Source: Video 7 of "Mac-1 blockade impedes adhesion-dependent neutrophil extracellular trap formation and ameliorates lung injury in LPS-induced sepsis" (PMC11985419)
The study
The authors test whether contact with endothelial cells, or with the adhesion protein ICAM-1, affects how neutrophils release extracellular DNA traps (NETs) under bacterial stimuli, and which adhesion receptors are involved.

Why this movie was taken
It is one of three live movies (PMA, LPS, LTA) with the integrin Mac-1 blocked. Human blood neutrophils were pretreated with the anti-Mac-1 antibody CBRM1/5, settled on ICAM-1-coated glass, and given LTA (a Gram-positive bacterial component) for 4 h at 37°C. Blue is Hoechst 33342 (nuclei); green is Sytox green, which does not cross intact membranes and labels extracellular DNA. The brownish layer showing cell outlines is probably bright-field; the paper does not say. Single panel, no clock. Companion movies were taken every 5 min for 4 h; the interval is not stated for this one. Scale bar 50 µm.

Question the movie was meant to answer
With Mac-1 blocked, do neutrophils on ICAM-1 release extracellular DNA under LTA, and if so when and how much?

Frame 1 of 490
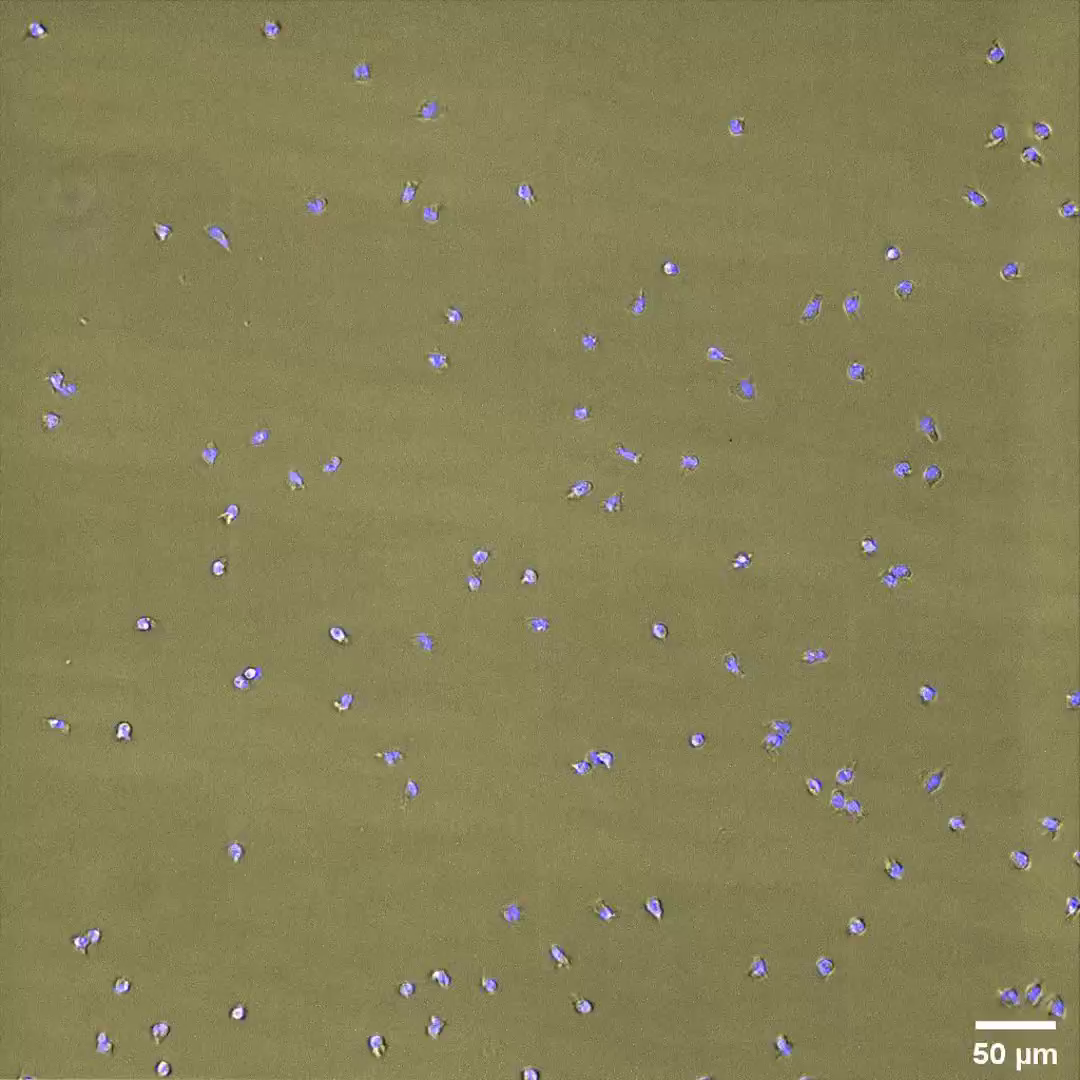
These are human neutrophils, short-lived blood phagocytes, resting on a coat of ICAM-1, the protein that inflamed endothelium displays to capture them. Neutrophils grip ICAM-1 through two β2 integrins, LFA-1 and Mac-1, which link it to the actin cortex and signal inward. LTA is sensed mainly through TLR2, and a strong enough stimulus can push a neutrophil to make a NET: in the classical route, the lobed nucleus decondenses, the envelopes fail and chromatin spills out. CBRM1/5 binds the activated form of Mac-1, so the experiment asks whether LTA can still drive that release when this receptor is blocked, with LFA-1 presumably still free to engage ICAM-1.

At the start the population looks alive and intact. Roughly a hundred scattered neutrophils, mostly single with a few pairs and small clusters, hold compact Hoechst-stained nuclei, and I see no clear Sytox signal, so no exposed DNA is evident. Many cells are already angular or drawn out, with ruffled edges or a pointed end, while others remain round. That suggests the actin cytoskeleton is active and some cells have polarised despite the block, perhaps using LFA-1, though one frame cannot show whether they are crawling or firmly attached.

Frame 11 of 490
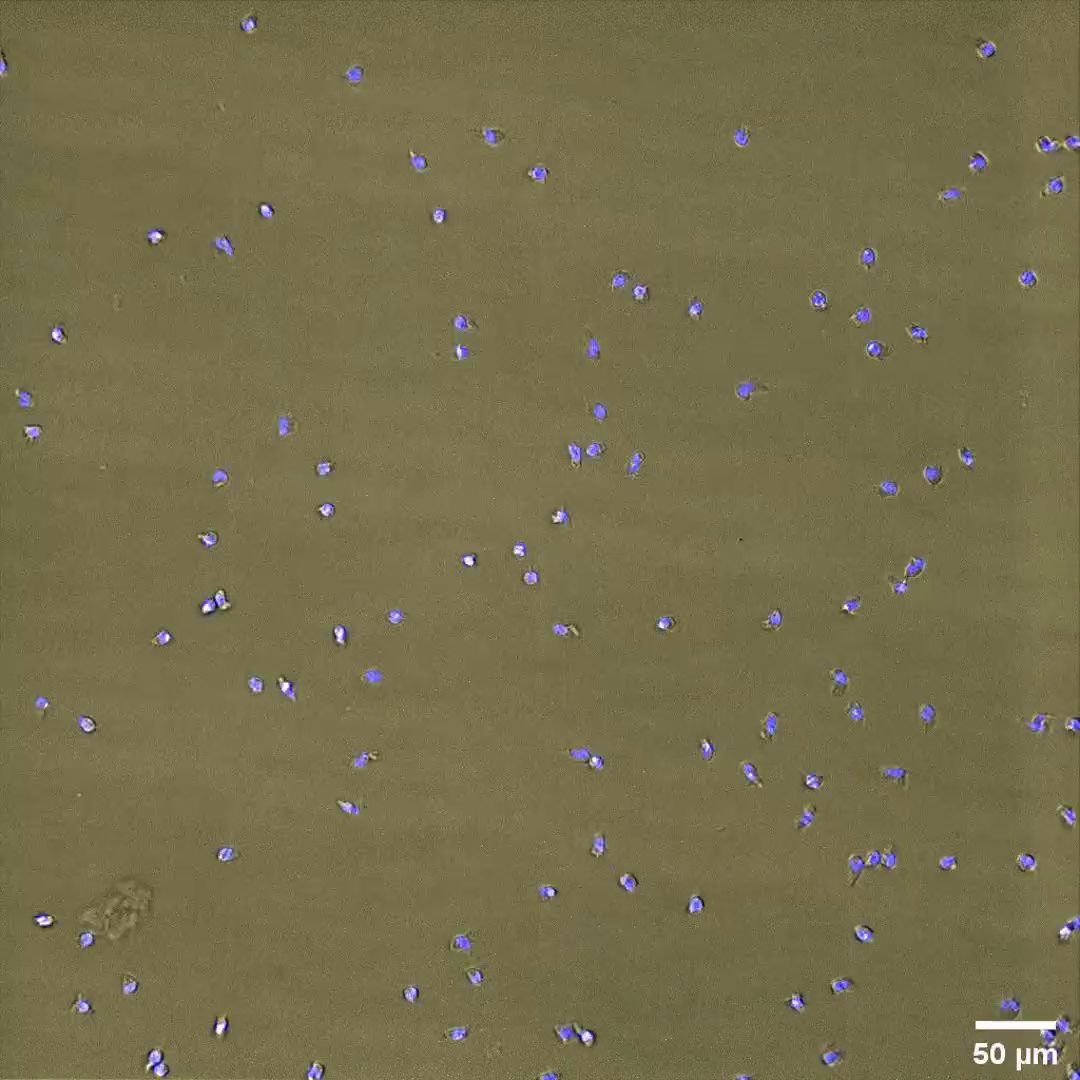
The neutrophils are migrating, so blocking Mac-1 has not immobilised them on ICAM-1. Most have changed position or outline, and groups have broken up or formed anew, while a few stay almost in place. This uneven rearrangement argues against simple drift of the field. Several cells carry a drawn-out tail, which fits actin pushing the front while myosin retracts the rear. The grip probably comes from LFA-1: human neutrophils with Mac-1 blocked still crawl on ICAM-1 through LFA-1 in other work [PMC10651737]. Incomplete block could also contribute, because CBRM1/5 recognises only the active form.

The whole change arrives in one step, and 490 frames at about ten per image would give 49 time points, matching 5-minute sampling over 4 h. At that spacing, shifts of tens of micrometres are within normal neutrophil crawling speed, but I cannot match most individuals with confidence.

A flat, rough patch a few cell widths across has also settled on the glass where none was visible before. It has no Hoechst-stained nucleus or Sytox signal of its own, so it is probably loose debris or platelets brought in by the medium.

Neutrophil nuclei remain compact with Hoechst, and no clear Sytox signal has appeared, so the cells are responding as motile, intact phagocytes with no visible DNA release.

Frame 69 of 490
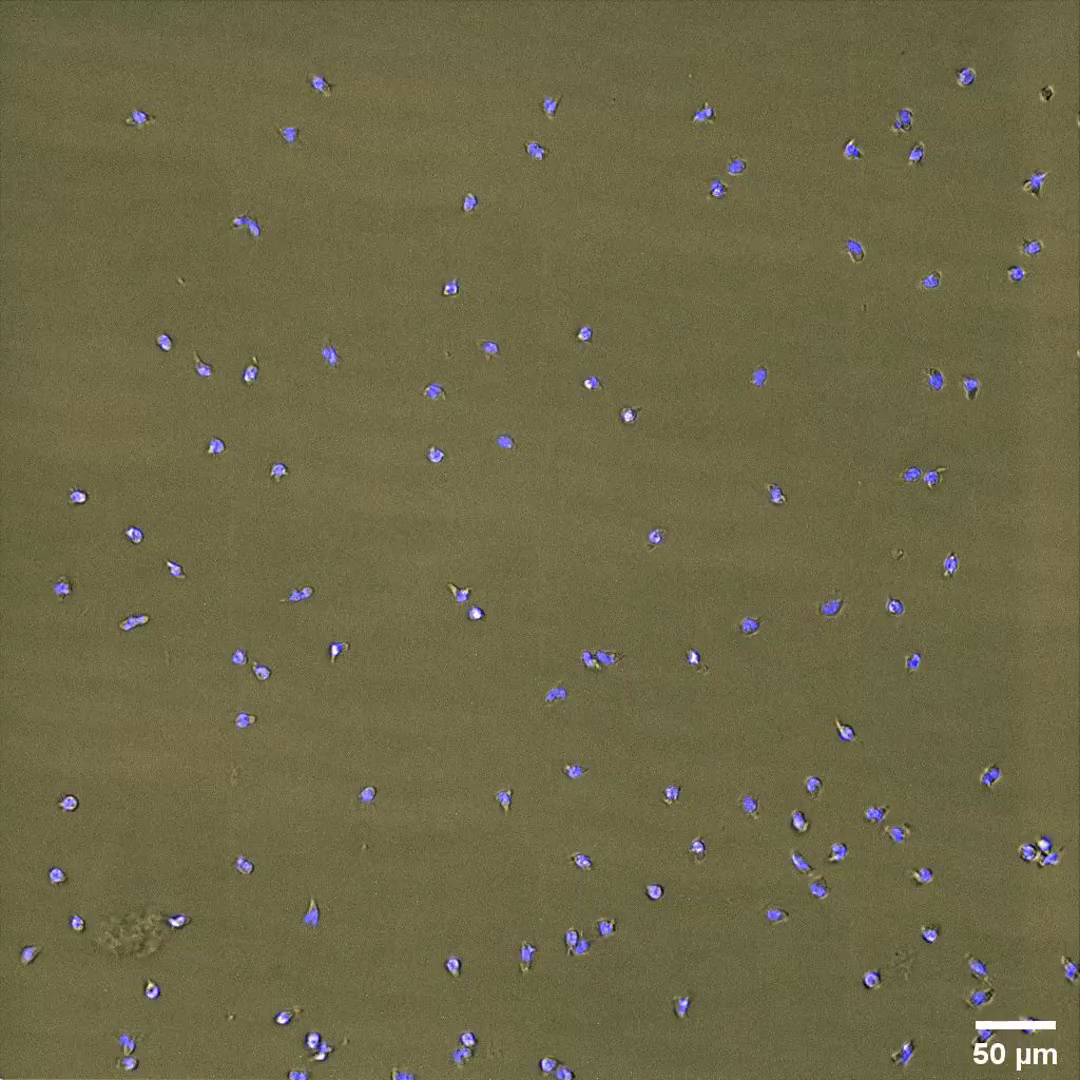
The neutrophils keep crawling as separate cells, with no sign yet of NET release. Their positions and contacts change at every image and in many directions, while the rough patch on the glass shifts only about 10 µm at a time, too little for whole-field drift to explain the cells' travel. The images still change about every ten frames, which would put this near 30 min if sampling is every 5 min.

The patch also changes outline, with neutrophils touching its rim, so it is loosely attached material that cells or the medium can nudge.

Many cells remain polarised, and one has a long, thin tail, as expected if its rear detaches late while the front advances. Sustained movement suggests that adhesions are being released as well as formed, probably through unblocked LFA-1. Pairs and small groups form and separate without building a growing cluster, so there is no visible swarming.

Hoechst-stained nuclei stay compact. A few look stretched or bilobed, more likely lobes deforming with the moving cell, or two touching cells, than chromatin decondensing. No clear Sytox signal indicates exposed DNA. This early absence cannot separate the Mac-1 block from a weak or slow response to LTA.

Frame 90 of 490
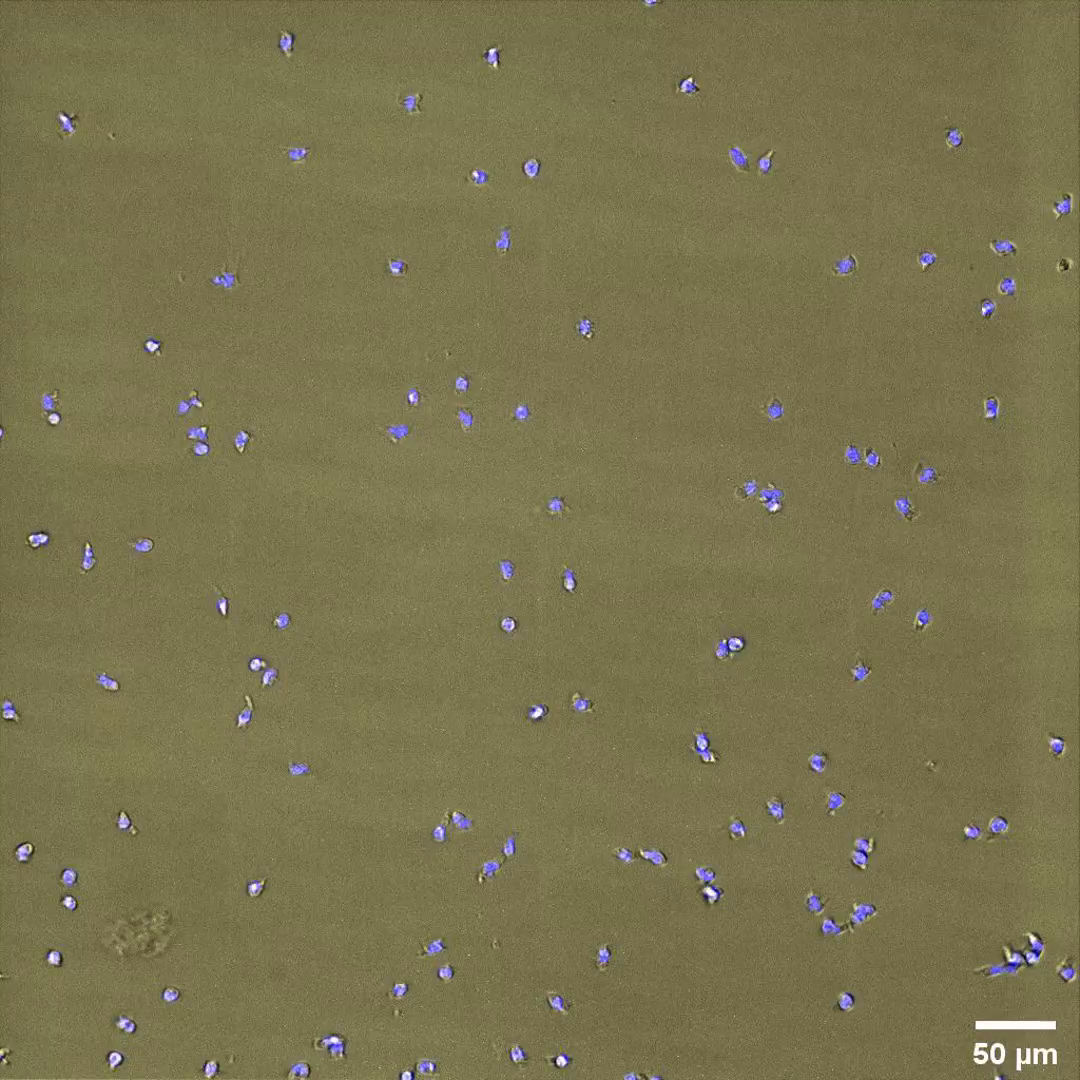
The neutrophils are still crawling and repeatedly changing partners, with no visible step toward NET release. Two new images fall in this interval, bringing the movie to about 40 min if sampling is every 5 min. In the first, several cells line up in a loose row in the lower right of the field and a few others are strongly stretched. By the second, that row has broken up into pairs and singles, so contacts this brief look more like chance encounters than lasting aggregation.

One group near the scale bar now contains several touching cells, with a drawn-out cell or process trailing from it. This could be the start of local clustering, or cells pulling past one another while a rear stays attached; one image cannot decide.

The Hoechst-stained nuclei remain compact. The white highlights in some rounded cells are probably bright-field refraction over the nucleus, and no Sytox-labelled cloud of DNA surrounds them. Under the Mac-1 block, the cells are still behaving as motile, intact neutrophils.

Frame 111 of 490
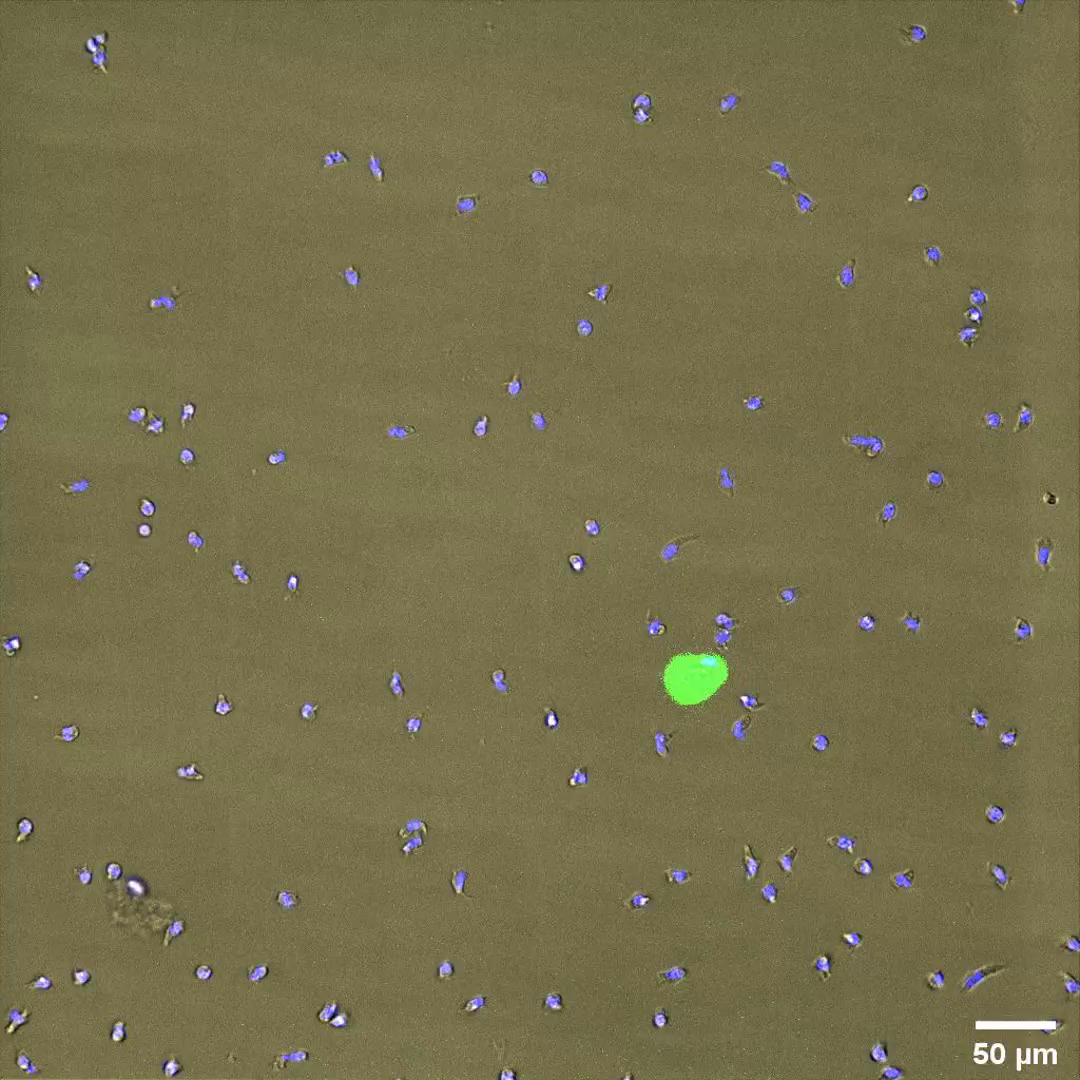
The first Sytox signal has appeared, so DNA or a membrane-leaky dead cell is now exposed, but it looks more like a loose body than a NET released where its cell was crawling. It arrives about 45 min in (assuming 5-minute sampling) near the top of the field, with no swelling or leaking nucleus there beforehand. One image later the only such body lies about 370 µm away, too far for neutrophil crawling. It then moves only about 25 µm and turns, its small Hoechst-positive spot changing sides. The abrupt slowing suggests that it has sunk onto, or caught on, the glass or the cells.

It is probably a floating dead cell or DNA clump carried by the medium, though two separate bodies or dye-binding debris are possible. It spans about 40 µm, several neutrophil widths, but saturation may exaggerate this.

The neutrophils around it stay polarised, with compact, Sytox-negative nuclei, so release is not spreading. A few lie close to it, without clear swarming. The group near the scale bar has dispersed, so it was a passing contact.

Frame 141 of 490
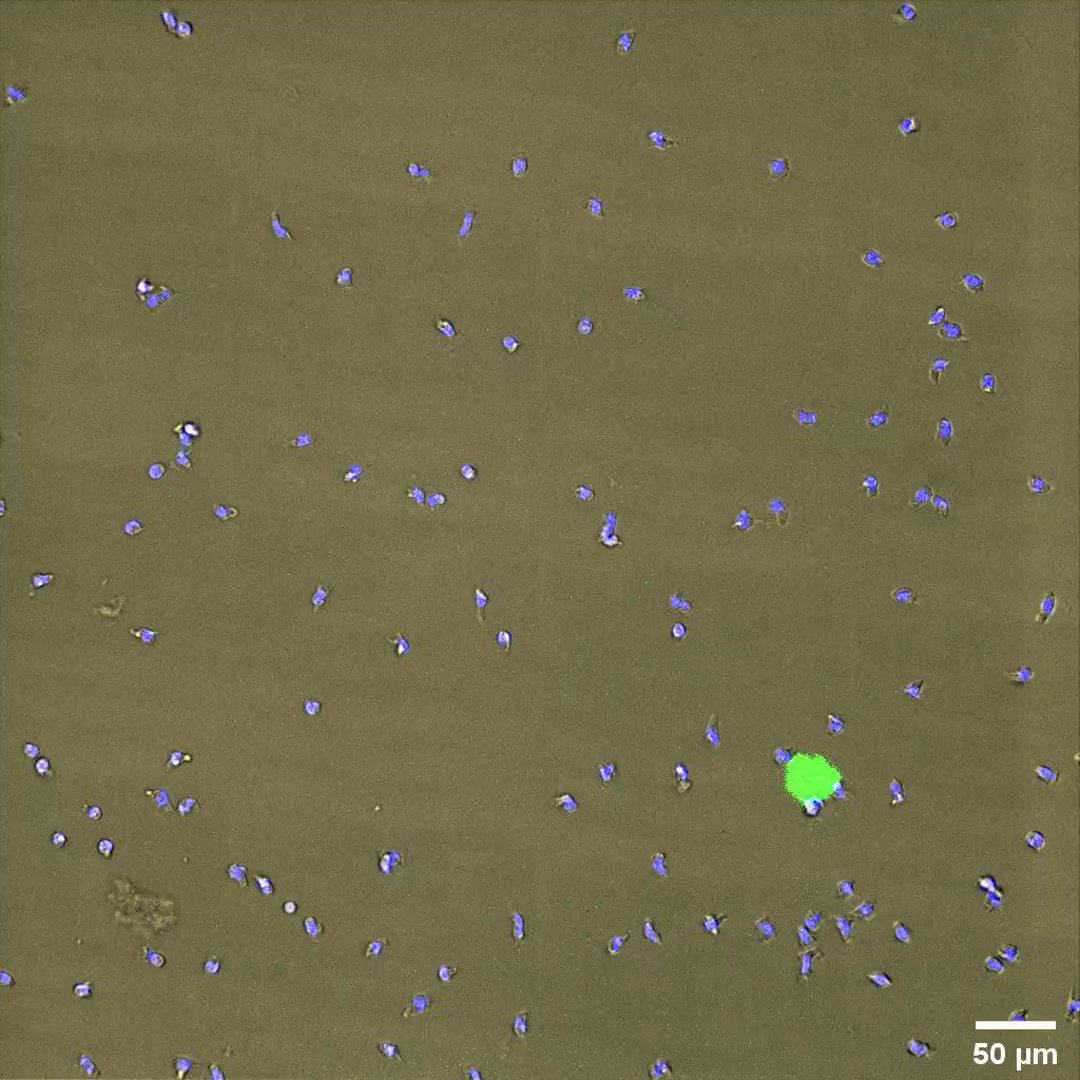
Neutrophils are now touching the Sytox-positive body and may be dragging it, while none visibly releases DNA of its own. Across three new images (to about 70 min if sampling is every 5 min), the body travels roughly 40, 40 and then 20 µm in much the same direction, a pace within neutrophil crawling speed. One cell touches it first, then several, and three sit at its edge at the end, although the partners may change. Towing by adherent cells would explain this, but slow drift in the medium with cells meeting it by chance remains possible. Any attraction would be local, as most neutrophils elsewhere keep wandering.

The body changes outline without enlarging, so exposed DNA is not visibly increasing. Its Hoechst-positive spots now coincide with cells at its rim, so the earlier spot that changed sides may have been an overlapping neutrophil rather than a sign of the body turning.

The touching cells keep compact nuclei, though glare at the rim could hide a weak Sytox signal.

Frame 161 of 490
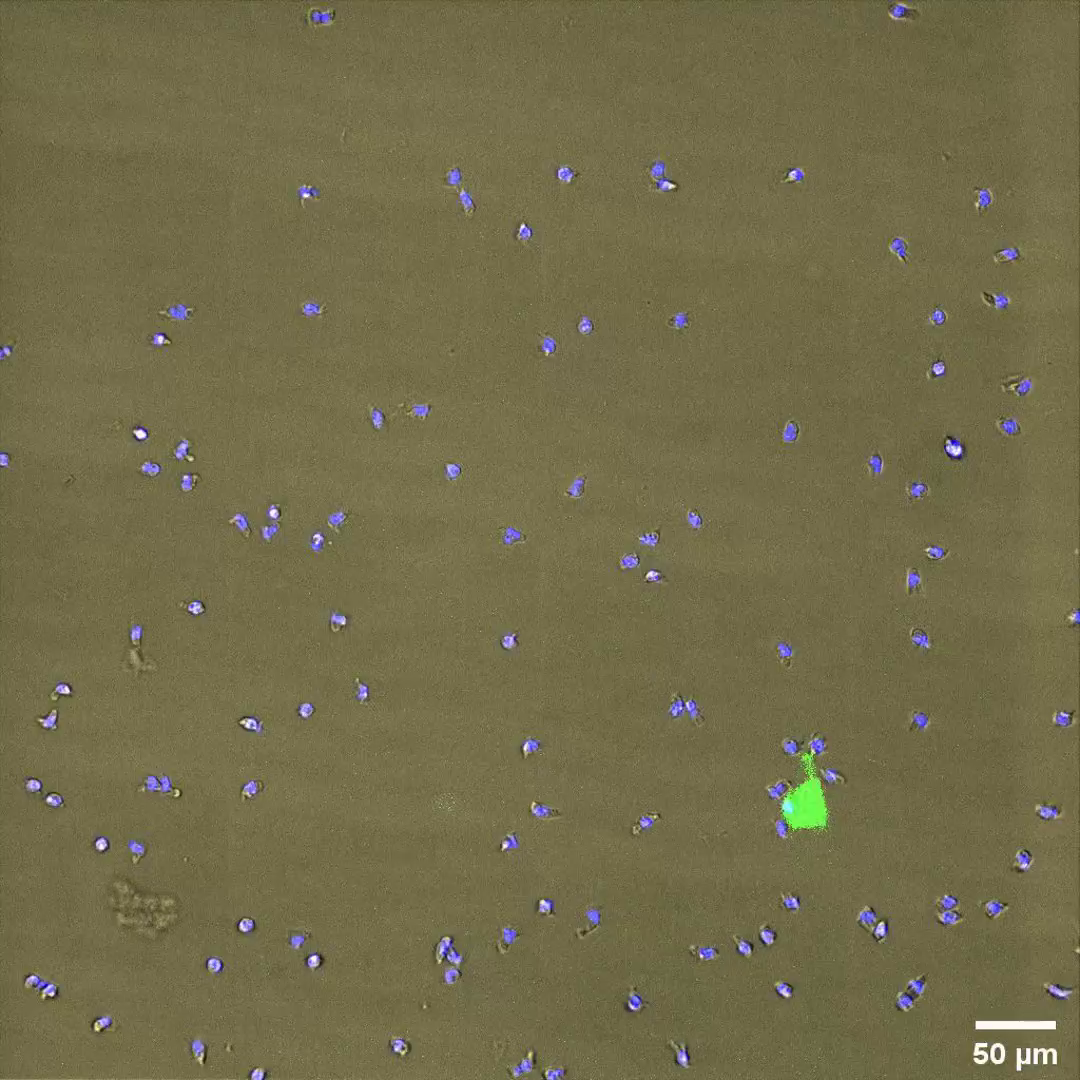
Neutrophils now appear to be pulling the Sytox-positive body out of shape, which suggests soft, sticky extracellular DNA more than an intact dead cell. Over two new images (to about 80 min if sampling is every 5 min), it first tapers toward one neutrophil at its upper edge, then carries a strand about 15 µm long that ends between two neutrophils. Its bulk moves on by roughly 25 µm, then back by perhaps 10 µm. This reversal, with strands ending at cells, favours crawling cells tugging in competing directions over steady drift, though eddies or shape change could contribute.

Five or six neutrophils now touch or border the body, up from three, which may reflect local attraction or simply cells sticking where they meet it. The main body has not grown, so I see no added DNA release; the strand is probably redistributed material.

Elsewhere the cells keep crawling with compact, Sytox-negative nuclei, and the loose groups below the body have rearranged. Under the Mac-1 block, no resident neutrophil has visibly made a NET.

